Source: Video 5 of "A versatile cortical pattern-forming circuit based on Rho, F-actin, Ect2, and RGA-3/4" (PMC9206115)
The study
The authors examine RGA-3/4, a GTPase activating protein (GAP) for the small GTPase Rho, in frog (Xenopus laevis) and starfish oocytes and embryos. They ask what part it plays in the dynamic behaviour of the cell cortex that accompanies cytokinesis.

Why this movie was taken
It is part of the basic description of RGA-3/4 in frog embryos. A late-stage embryo (the text gives approximately stage 9-10 for the wild-type protein) expresses wild-type Xenopus RGA-3/4 fused to three copies of GFP, from a very low dose of injected mRNA left to build up slowly. It is a single-channel, single-panel confocal time-lapse of a field of embryo cells. The only label is RGA-3/4-3xGFP, shown in a purple-to-yellow colour scale in which yellow appears to be the stronger signal. Frames are 11 s apart, played at 20 frames per second. The printed clock is min:s from the start of recording and runs from 00:00 to 23:28. Scale bar 25 µm.

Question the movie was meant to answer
Where is RGA-3/4 found in the cells of the embryo, and does its distribution differ between cells or change over time?

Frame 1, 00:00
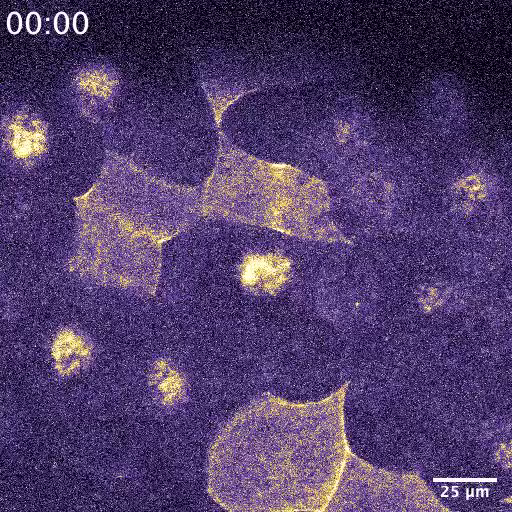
The embryo's cells hold RGA-3/4 in different places: in most it sits in what is probably the nucleus, in a few it fills the cytoplasm and lines the cortex, and in two of these it also marks a band across the cell. This is an epithelium of a frog embryo around the start of gastrulation. Rho, in its GTP-bound form, drives actin assembly and myosin-II contraction at the cortex, and a GAP such as RGA-3/4 switches Rho off by speeding GTP hydrolysis. In other work on frog cells, disabling the GAP activity of another cytokinetic GAP, CYK-4, widens the equatorial Rho zone (PMC5627578). By this stage frog cells have lost synchrony (PMC3994770), so one field should sample many cell-cycle phases.

Here RGA-3/4-3xGFP concentrates in mottled, rounded bodies about 15–20 µm across, the size expected of interphase nuclei, while the cytoplasm around them stays dim. Several other cells show no such body; their cytoplasm is brighter throughout and their borders brighter still, placing the GAP where it could meet cortical Rho. My guess is that these cells are in mitosis, with the nuclear envelope open and the GAP released. The two with broad, diffuse bands, bright where each band meets the cell's sides, are probably already starting cytokinesis. Uneven mRNA inheritance could also make some cells brighter, though it would not explain the missing nuclear signal or the bands.

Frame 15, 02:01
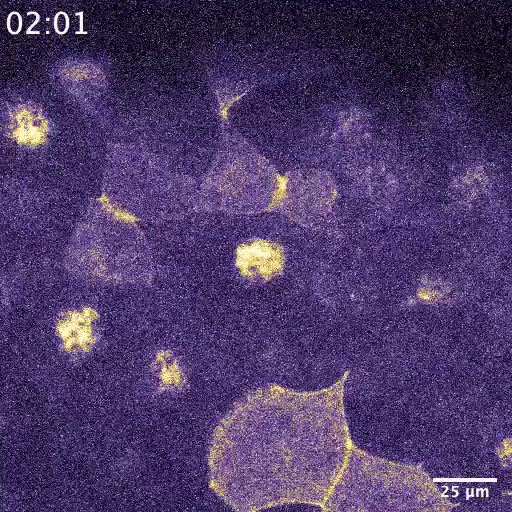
Two of the nucleus-free cells are dividing, and RGA-3/4 gathers at their cleavage furrows. In each, the broad, diffuse zone across the cell equator tightens into a compact band by about 01:17, then keeps shortening as the furrow draws in. The left band shrinks from roughly 40 to 17 µm and the right from about 26 to 15 µm. This supports the mitosis reading for the cells that lack a nuclear store.

Rho drives the contractile ring, so its GAP is arriving where Rho should be most active. Probably it keeps Rho cycling and the zone narrow, though Rho itself is unlabelled. Meanwhile the daughters' cytoplasm and outer borders dim. Bleaching alone is unlikely, since several nuclei stay bright; recruitment to the furrow or early nuclear import could contribute, and faint patches inside some daughters may be nuclei re-forming.

The large rounded cell and its neighbour below keep cytoplasmic and cortical GAP without a furrow in view, so they are probably earlier in mitosis.

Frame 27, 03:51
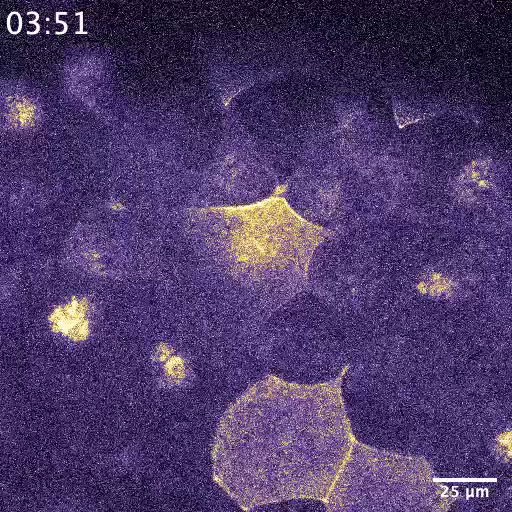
The central interphase cell enters mitosis and releases its nuclear store of RGA-3/4, which supports the earlier guess about nuclear envelope breakdown. The GAP stays in a sharp-edged nucleus through 03:18. At 03:29 it has already spilled out of one side, filling the cytoplasm between the nucleus and the upper border while the far side is still dark. By 03:40 the nuclear edge is gone, and by 03:51 the GAP has reached the right border as well. This gradient fits protein diffusing from a burst nucleus whose envelope probably opened first, or lies nearest the cortex, on that side; new synthesis could hardly act so fast. The upper border is already brighter than the adjoining cytoplasm, so cortical binding probably begins as soon as the GAP arrives. Nuclear storage would thus keep it from cortical Rho until mitosis.

A cell at the embryo's edge, mostly out of view, probably did the same earlier: at 02:12 its blurred, nucleus-like body fades and its border lights up.

In the two dividing cells, the furrow bands shrink to spots about 5 µm across, consistent with nearly complete ingression. Small clustered patches sharpen in some daughters, probably nuclei re-forming and importing the GAP. The large mitotic pair still shows no furrow.

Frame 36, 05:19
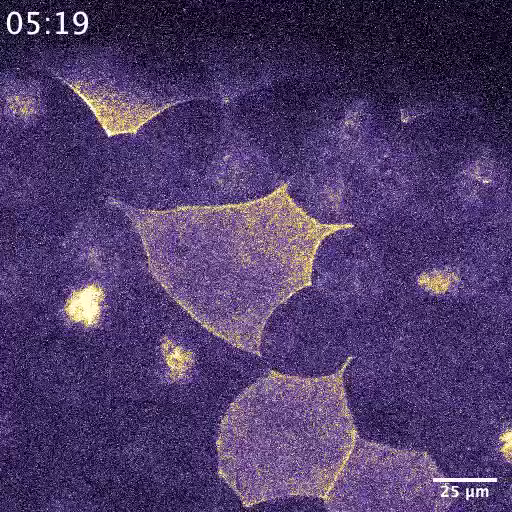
The central cell finishes spreading its released RGA-3/4, and the GAP binds the cortex wherever it arrives. By 04:13 it has faintly reached the lower tip, some 45 µm from the former nucleus. The far left border sharpens later, from about 04:24 to 05:08, while the dense cloud at the release site thins. This fits diffusion at very roughly 10 µm²/s, with delivery rather than cortical readiness probably limiting binding. The right side is still brighter at 05:19, so mixing is incomplete.

A cell near the opposite end of the embryo's edge, the edge cell from here on, appears to do the same. Its dim, blurred body was probably a nucleus out of focus; at 04:35 the nearest border lights up, and by 05:19 GAP fills the visible cytoplasm and lines the other borders. Its neighbours stay dark, so release is timed cell by cell. The nucleus beside it fades without any filling of its cytoplasm, so that one is probably sinking out of focus, not opening.

The small spot near the central cell's left corner, probably the last of one furrow, fades. The large mitotic pair still has no visible furrow.

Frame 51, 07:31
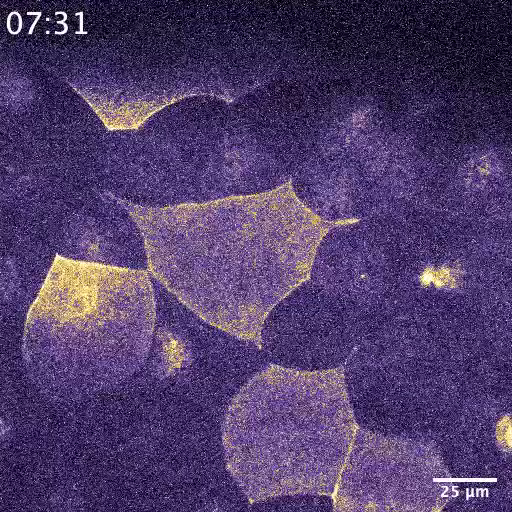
Another cell, called the third cell from here on, enters mitosis and releases RGA-3/4 from its nucleus, the brightest in the field. That nucleus is still compact and sharply bounded at 06:47, slightly rounder than before. At 07:09 a haze appears beside it, and by 07:20 the GAP has spilled into the cytoplasm and reached the nearest borders, leaving a dense remnant at the old nuclear site. By 07:31 the remnant is thinning and the cell's far side is filling. Borders brighten in the same order, nearest first, which supports delivery limiting cortical binding. The spread is lopsided, as in the central cell; an off-centre nucleus would crowd protein against the nearer cortex, and the envelope may also have opened first on that side. Neighbouring nuclei keep their GAP.

The central cell is now nearly evenly filled, as continued diffusion predicts, and its cortex remains lined. Neither it nor the larger cell of the mitotic pair shows a furrow, so cortical RGA-3/4 can precede furrowing by minutes. The smaller cell of the pair may be starting: from about 06:36 GAP collects along its lowest visible part, at the edge of the view, and at the adjoining end of the border it shares with the larger cell, while its own cytoplasm begins to dim.

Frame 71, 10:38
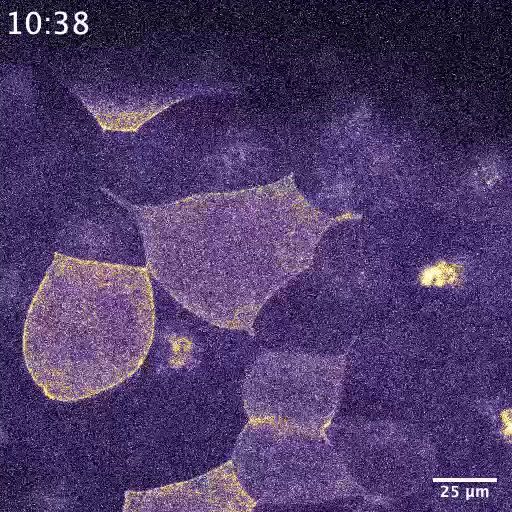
Both cells of the mitotic pair carry out cytokinesis, about a minute and a half apart, and RGA-3/4 shifts from their whole cortex to the furrows. In the larger cell, faint patches at 08:04 become a broad equatorial band by 08:15–08:37, before the sides visibly pinch in. The band then tightens as it shortens from roughly 50 to 32 µm, while the daughters' cytoplasm and outer borders dim. Spindle signals probably activate Rho at the equator and recruit its GAP there. This cell held cortical GAP for over eight minutes first, so cortical binding alone does not trigger furrowing.

The smaller cell is ahead. Its band lies at the lower edge of the view; by 08:59 the visible daughter has rounded up above an indented band, which shortens through 09:43 and has almost faded by 10:38 as the daughter's cytoplasm darkens.

The third cell is lined all round by 08:37 and nearly evenly filled by about 09:10, two minutes after release, as expected for diffusion. A fourth cell, at the lower edge, fills with GAP from 08:59, probably from a nucleus out of view. The central cell still has no furrow seven minutes after release; only its release side has dimmed while the far side holds steady, so mixing explains this better than bleaching.

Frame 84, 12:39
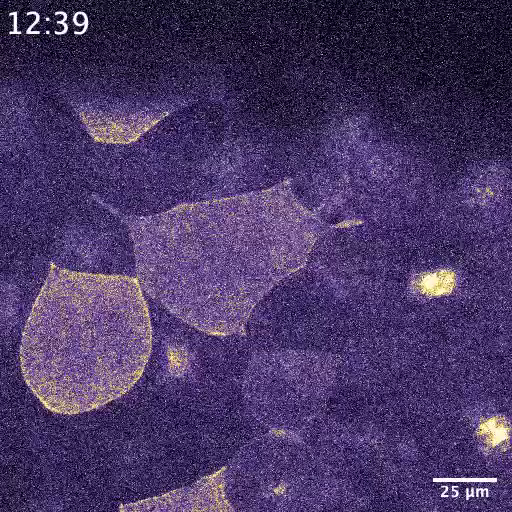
The larger cell of the pair draws its furrow in by more than half while at least one daughter starts to rebuild its nuclear store of RGA-3/4. The furrow band shortens from about 32 µm to a faint 14 µm, roughly 9 µm per minute, so the GAP stays at the ring while it closes. Its fading suggests Rho signalling there is winding down, though the ring may also be partly leaving the focal plane.

In the lower daughter a small patch appears faintly at 11:33 and is distinct by 11:55, before the furrow has closed. It is probably a re-forming nucleus importing the GAP. Both daughters' cytoplasm and outer borders continue to dim while neighbouring interphase nuclei stay bright, which argues against bleaching and fits import, perhaps with some degradation. The upper daughter shows no clear nucleus, possibly because it lies out of focus.

The central cell may be preparing its own furrow: from about 12:17, nearly nine minutes after release, one stretch of its lower border brightens above the rest, though no band crosses the cell yet. The third cell remains filled and evenly lined over five minutes after release, so it is probably still before anaphase.

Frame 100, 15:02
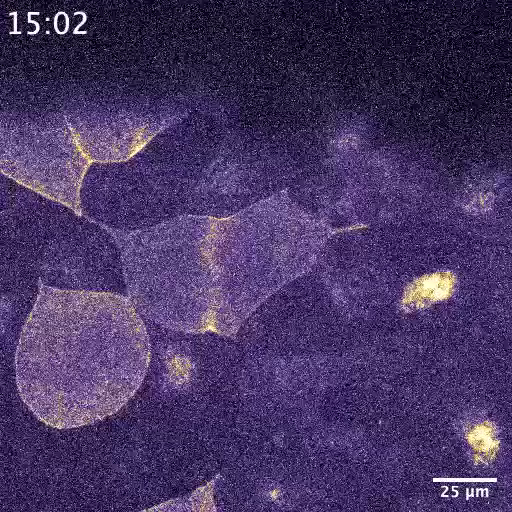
The central cell begins cytokinesis, sending RGA-3/4 to its equator almost ten minutes after releasing it. The bright stretch on its lower border strengthens and the opposite border brightens by 13:01; at 13:12–13:23 a diffuse band joins them and then strengthens, probably equatorial cortex seen face-on. The band shortens little (about 54 to 47 µm) while cytoplasm and outer borders dim, so recruitment again precedes strong ingression. The cell has therefore probably entered anaphase.

The edge cell released its GAP about a minute after the central cell, and gains a bright border patch about a minute later too, at 14:07. This is probably one end of a furrow, and suggests a shared release-to-furrow delay. The third cell, under eight minutes past release, still lacks a furrow.

A fifth cell, beside the edge cell, fills from its far side at about 12:50, and its borders light in that order by 13:45, again fitting diffusion. The source is probably the nucleus that earlier faded out of focus near the embryo's edge, since the haze starts close to where it was last seen. In the earlier division the last furrow spot disappears, while the lower daughter's small presumed nucleus remains.

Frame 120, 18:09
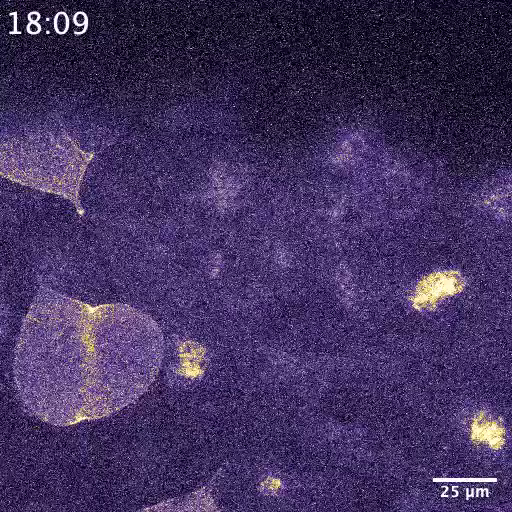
The central cell pulls its contractile ring nearly shut, and the third cell begins cytokinesis on about the same delay. In the central cell, the RGA-3/4 band first narrows, then shortens from about 47 to 19 µm by 17:03 and to a fading remnant of about 10 µm, as its sides draw in. The GAP stays with the closing ring while cytoplasm and outer borders dim almost to interphase level. A faint patch in the right daughter may be a re-forming nucleus.

The third cell gains a patch on its upper cortex at about 16:08 and a full equatorial band by 16:41–16:52, before clear indentation. The patch comes nine minutes after release, close to the central and edge cells, so nuclear envelope breakdown probably starts a shared mitotic timer.

The edge cell's border patch bends inward and then fades with its cytoplasm, supporting a furrow. The fifth cell, little more than five minutes past release, stays lined without one. The small interphase nucleus beside the third cell brightens again, having dimmed and shrunk until about noon of the recording (12:00), so a change of depth is as likely a cause as import.

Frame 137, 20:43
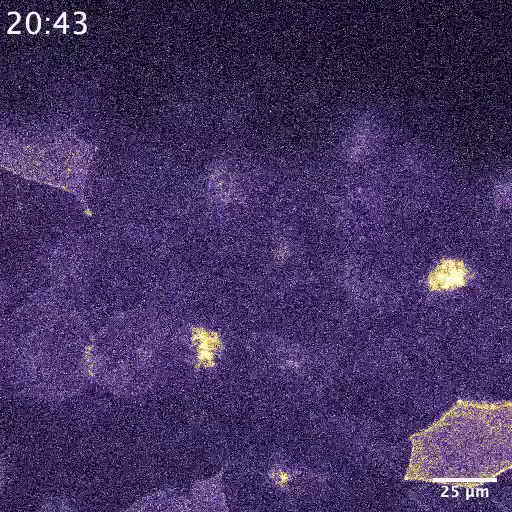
A sixth cell, at the lower right of the field, enters mitosis and releases RGA-3/4 from its nucleus, while the third cell closes its furrow. The sixth cell's nucleus is still a compact body at 19:04 and has a spreading halo at 19:15. By 19:26 the GAP has escaped as a dense cloud that lights the nearby upper border, and by 19:48 it reaches the far side. The visible borders are lined by 20:10, and the cytoplasm is nearly even by 20:43, so diffusion again appears to set the order of cortical binding. The bright nucleus above keeps its GAP, confirming release cell by cell.

In the third cell, the band shortens from about 48 to 14 µm as the daughters round up and their cytoplasm and outer borders dim, repeating the central cell's sequence. The fourth cell starts to dim about eleven minutes after it filled, and by 20:21 its visible outline bulges; it too may be leaving mitosis, with its furrow out of view.

The fifth cell keeps its cytoplasm filled and its border lined, without a visible furrow, eight minutes after release. That is still short of the nine to ten minutes the other cells needed.

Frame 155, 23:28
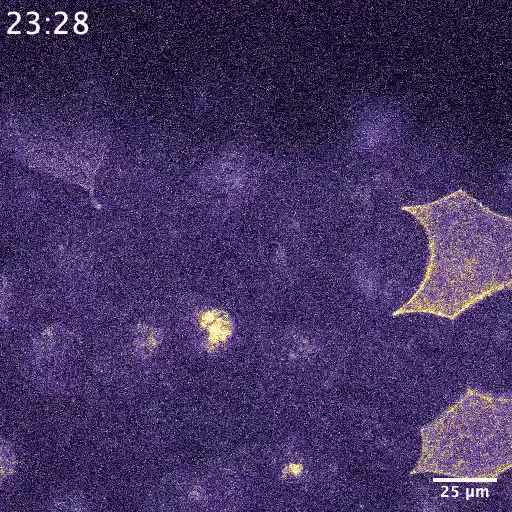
A seventh cell, on the right, enters mitosis and releases its nuclear RGA-3/4, about three minutes after the sixth cell below it. Its nucleus is still compact at 22:00; a halo appears at 22:11, and by 22:33 the nearest border is lit while a dense cloud persists and distant corners stay faint. By 22:55 every visible border is lined, and by 23:28 the cytoplasm is nearly even, so diffusion again appears to set the order of cortical binding.

The third cell finishes the opposite transition. A patch is distinct in its right daughter by 21:16, while the furrow remnant is still fading, and then strengthens; the left daughter shows a fainter one. These are probably re-forming nuclei importing the GAP, some 14 minutes after release. The fourth cell's dimmed, bulging daughter gains a similar faint patch by 23:06, also about 14 minutes after it filled.

The fifth cell gathers GAP at the edge of the view from about 21:27, nine minutes after release, and its cytoplasm then dims from 23:06; this is probably one end of a furrow. The sixth cell stays lined without one only four minutes after release, consistent with the mitotic timer. RGA-3/4 thus cycles from nucleus to cortex to furrow and, in daughters, apparently back to the nucleus, each cell on its own schedule.

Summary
RGA-3/4 changes compartment with the cell cycle, each cell on its own schedule. Interphase cells hold this Rho GAP in what are probably nuclei, away from cortical Rho. On entering mitosis they release it, most clearly in the central cell (03:29), the third cell (07:09), the sixth (19:15) and the seventh (22:11). It spreads through the cytoplasm within about two minutes, lining the cortex in the order it arrives, as diffusion would predict. After several minutes of cortical residence, it gathers in an equatorial band before the sides visibly indent: in the larger cell of the mitotic pair by 08:15–08:37, the central cell at 13:12–13:23 and the third cell at 16:41. The pair's smaller cell divides slightly ahead of the larger, at the edge of the view. The band shortens with the closing furrow while cytoplasm and outer cortex dim. Small patches, probably re-forming nuclei, then appear in some daughters (11:33–11:55, 21:16, 23:06). Keeping Rho cycling and focused at the furrow is the GAP's likely job, but Rho is unlabelled here.

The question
The movie answers it clearly for location and timing. RGA-3/4 is nuclear-like in interphase cells, cytoplasmic and cortical in mitotic cells, and concentrated at furrows during cytokinesis. Several states coexist at 00:00, 10:38 and 18:09. Following single cells shows that these are successive states: the central cell goes from nuclear (00:00) to cortical (05:19, 10:38) to furrow (13:23 onward), and the third cell does so later (furrow at 18:09). Nuclear identity and mitotic stage are inferred, since DNA and spindles are unlabelled. The return to daughter nuclei is only partly shown, and some nuclei brighten or fade as their depth changes. One embryo and an added fusion protein cannot show what RGA-3/4 does to Rho.

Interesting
1. Daughters seem to keep less RGA-3/4 than their mother held. The third cell's daughters have only faint patches at 23:28, and the central cell's daughters are nearly dark at 18:09. In another of the study's movies, which also labels F-actin, RGA-3/4 likewise dims in both daughters while their actin signal does not fall. Destruction at mitotic exit is possible; in human cells the Rho activator Ect2 is degraded after mitosis through APC/C-Cdh1 (PMC3158779). Confidence is low to moderate, because focus or nuclei outside the plane could contribute. Test: measure whole-cell signal in z-stacks, with and without proteasome or APC/C inhibition.

2. The central, edge, third and probably fifth cells first gather RGA-3/4 locally on the cortex about nine to ten minutes after release, and the central and third cells show a full band about half a minute or more later. Cortical GAP alone therefore does not trigger furrowing, and a shared mitotic timer could set the delay. Confidence is moderate, from four cells, two of them only partly in view. Test: label chromosomes and active Rho, then prolong the spindle checkpoint.

3. Borders nearest the release site brighten first, suggesting that the cortex can already bind the GAP and that nuclear storage limits access. Confidence is moderate to high for the order, lower for the cause. Test: force RGA-3/4 out of interphase nuclei and see whether it binds the cortex and lowers Rho activity.

